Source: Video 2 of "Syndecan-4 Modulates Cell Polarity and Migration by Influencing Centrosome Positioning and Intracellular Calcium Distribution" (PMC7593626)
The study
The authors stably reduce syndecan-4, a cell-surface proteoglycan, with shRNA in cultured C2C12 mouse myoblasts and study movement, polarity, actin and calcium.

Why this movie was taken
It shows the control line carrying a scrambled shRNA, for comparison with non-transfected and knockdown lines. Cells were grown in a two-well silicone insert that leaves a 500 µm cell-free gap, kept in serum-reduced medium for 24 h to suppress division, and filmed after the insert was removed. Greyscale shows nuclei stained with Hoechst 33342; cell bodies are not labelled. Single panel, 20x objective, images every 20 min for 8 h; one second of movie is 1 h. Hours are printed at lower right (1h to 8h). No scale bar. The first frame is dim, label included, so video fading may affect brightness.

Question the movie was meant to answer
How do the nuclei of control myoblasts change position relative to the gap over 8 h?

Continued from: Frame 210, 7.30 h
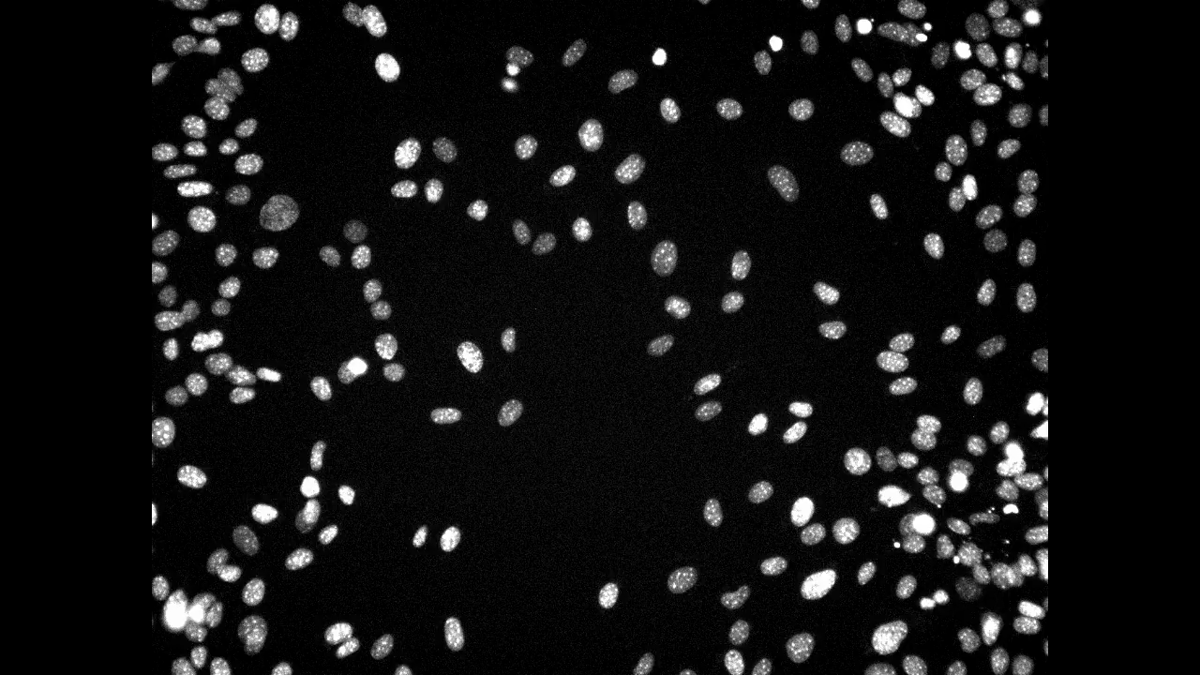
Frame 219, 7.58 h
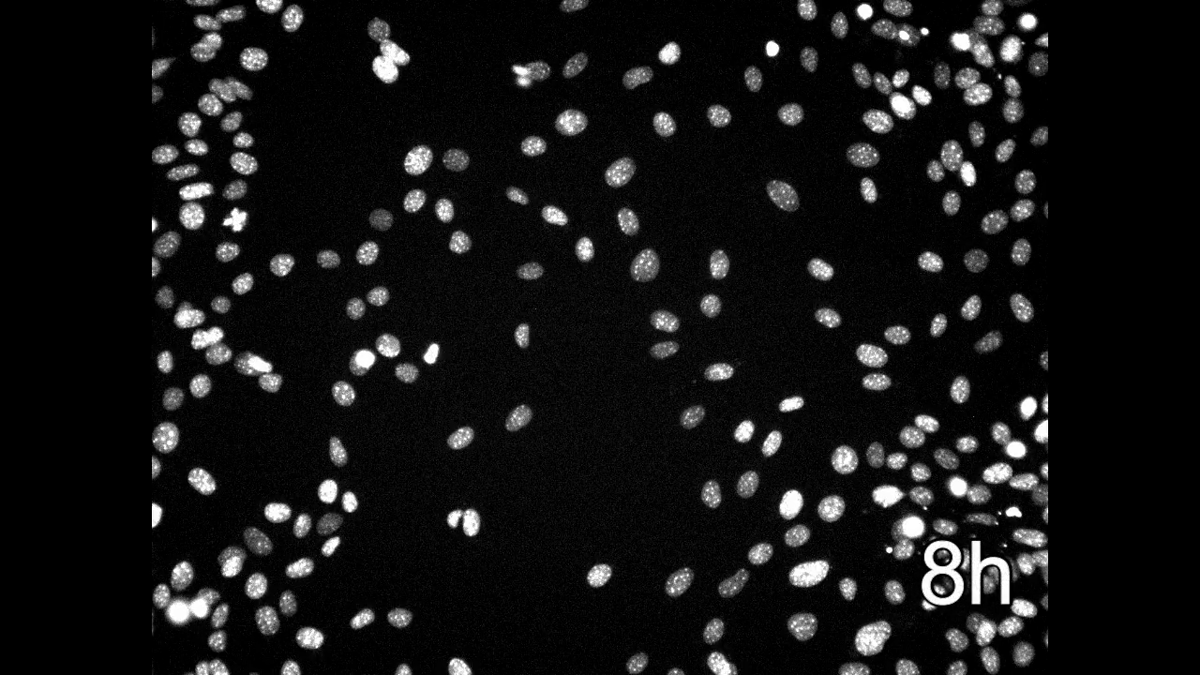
Both margins are still advancing at the 8 h mark, but the gap is not closed. The lower gap narrowed by about a seventh, and so did the stretch between facing cells at mid-gap. The lone leader has now been met: a dense-sheet cell advanced until its nucleus lay beside the leader's, about one nuclear length away, and the leader barely moved. In the upper gap, where nuclei are already close, several central ones shifted along the gap or slightly back. That fits contact making cells repolarise, though single paths there are ambiguous. Dense-sheet cells above the heap again moved gapward, and in the heap an overlapping intense mass resolved into a round body and a speckled nucleus, so unstacking continues.

In the sparse sheet, a large, finely textured nucleus disappeared and a cross-shaped chromosome mass appeared farther from the gap, suggesting prometaphase; its size and shape hint at a polyploid cell with a multipolar spindle. A front nucleus likewise gave way to a bar set back from the edge, probably a metaphase plate. Rounding for mitosis may have drawn both backward. Near the top, one compact body decondensed into an ordinary nucleus, so that cell was alive.

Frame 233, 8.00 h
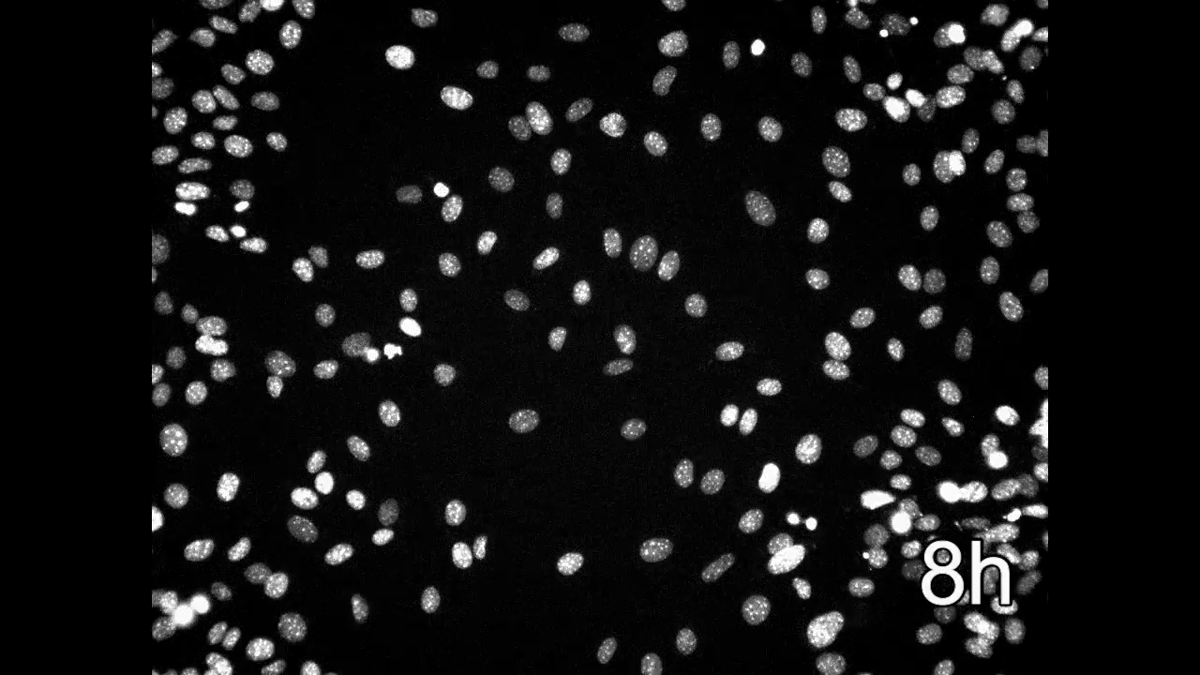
The control myoblasts end the movie still migrating. The fronts have nearly merged in the upper gap, but a nucleus-free strip remains lower down. Around mid-gap it narrowed by more than a third, mainly because a dense-sheet cell advanced while the opposing sparse-sheet cell stayed almost still; another nearby sparse-sheet cell moved along the gap instead. The lone leader has reversed: after a dense-sheet cell came alongside, the two moved together toward the leader's own sheet, by well over a nuclear length. That fits contact making the leader repolarise, as in contact inhibition of locomotion, or the dense-sheet cell pushing or dragging it; the nuclei cannot separate these. Cells behind the tear moved gapward together, but the vacated area gained few nuclei and still holds about half its earlier number.

Division continues alongside migration. At the lower dense margin, a speckled nucleus condensed into an irregular mass, then became two small bodies, fitting prometaphase followed by anaphase or telophase within two imaging steps. The cross-shaped mass narrowed into a bar, then gave way to two compact bodies flanking its former position, making an ordinary bipolar division likelier than the multipolar one I suggested. The set-back bar was followed by two bodies, probably sisters, though intense neighbours blur the tracing. The closure is therefore mostly migration, with some cells added by division.

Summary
C2C12 myoblasts are muscle precursors that crawl individually, though neighbours remain mechanically linked. Freed by insert removal, single cells on the sparse side moved first (by about 1.5 h), and both margins were advancing by about 2.5 h. From the first steps until the tear, the dense sheet's leading rows outpaced the cells behind them, most clearly around 3 to 4 h, which fits edge cells pulling themselves forward better than pressure from behind. The two sheets' average approach was roughly three times faster after 4 h than in the first imaged hour. At about 4 h a patch of the dense sheet abruptly tore away and heaped up, probably by contractile recoil, since both rims sprang back. The leaders ahead of it kept advancing, by about 5 h the heaped cells had begun to re-spread, and by about 7 h the vacated area held about half its earlier number of nuclei. Facing nuclei became intermingled in the upper gap. The lone leader, which had crossed furthest, turned back after a dense-sheet cell reached it (7.6 to 8 h), possibly by contact inhibition. Cells also divided and some probably died, so nuclear counts reflect more than migration. Protrusions, adhesions and syndecan-4 itself were never visible.

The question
Nuclei of control myoblasts moved into the gap from both sides, with net progress made of uneven advances, pauses, turns and occasional retreats. At 1.00 h the gap was almost empty except for the string and lone leader on the sparse side. By 3.06 h both margins had moved inward, and by 6.39 h the upper fronts were close. At 8.00 h nuclei were spread across the upper gap, while lower down the widest nucleus-free strip had shrunk to about an eighth of its starting width. The movie therefore answers the descriptive question clearly, but speed and persistence only partly: tracks are sampled every 20 min, the whole field shifts by up to about a fifth of a nuclear length between exposures and so mimics sheet-wide bursts and pauses, and tearing and division complicate closure. It cannot by itself show any effect of syndecan-4, which needs the companion lines.

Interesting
The dense sheet tore locally while its leaders kept migrating (about 4 to 8 h). The tear is certain; its cause is not. Its two rims recoiled in opposite directions, which favours contractile tension exceeding adhesion over fluid peeling the cells; epithelial sheets are known to retract over many cell diameters when their tension is unbalanced (PMC3167843). The non-transfected companion movie showed no such tear at the nine time points compared. Traction force microscopy with actin and paxillin reporters, with and without low-dose blebbistatin, would test this, and replicate wells would show whether it recurs.

Myoblasts divided despite serum reduction. Bars followed by paired bodies that later decondensed make this fairly sure, though some compact nuclei remain ambiguous, partly because stacked cells also look intense and Hoechst staining brightened about fourfold over the first hours. Division would inflate apparent closure. H2B and FUCCI reporters with a caspase-3/7 sensor would separate mitosis from death, and a division inhibitor would measure its contribution.

A few nuclei are much larger than their neighbours, and one large pale nucleus from the dense sheet appears to enter the gap alongside smaller ones (3.06 to 8.00 h). These could be polyploid, or unusually flat. Size is clear, ploidy a guess; integrated DNA content, centromere FISH and confocal volume would test it.

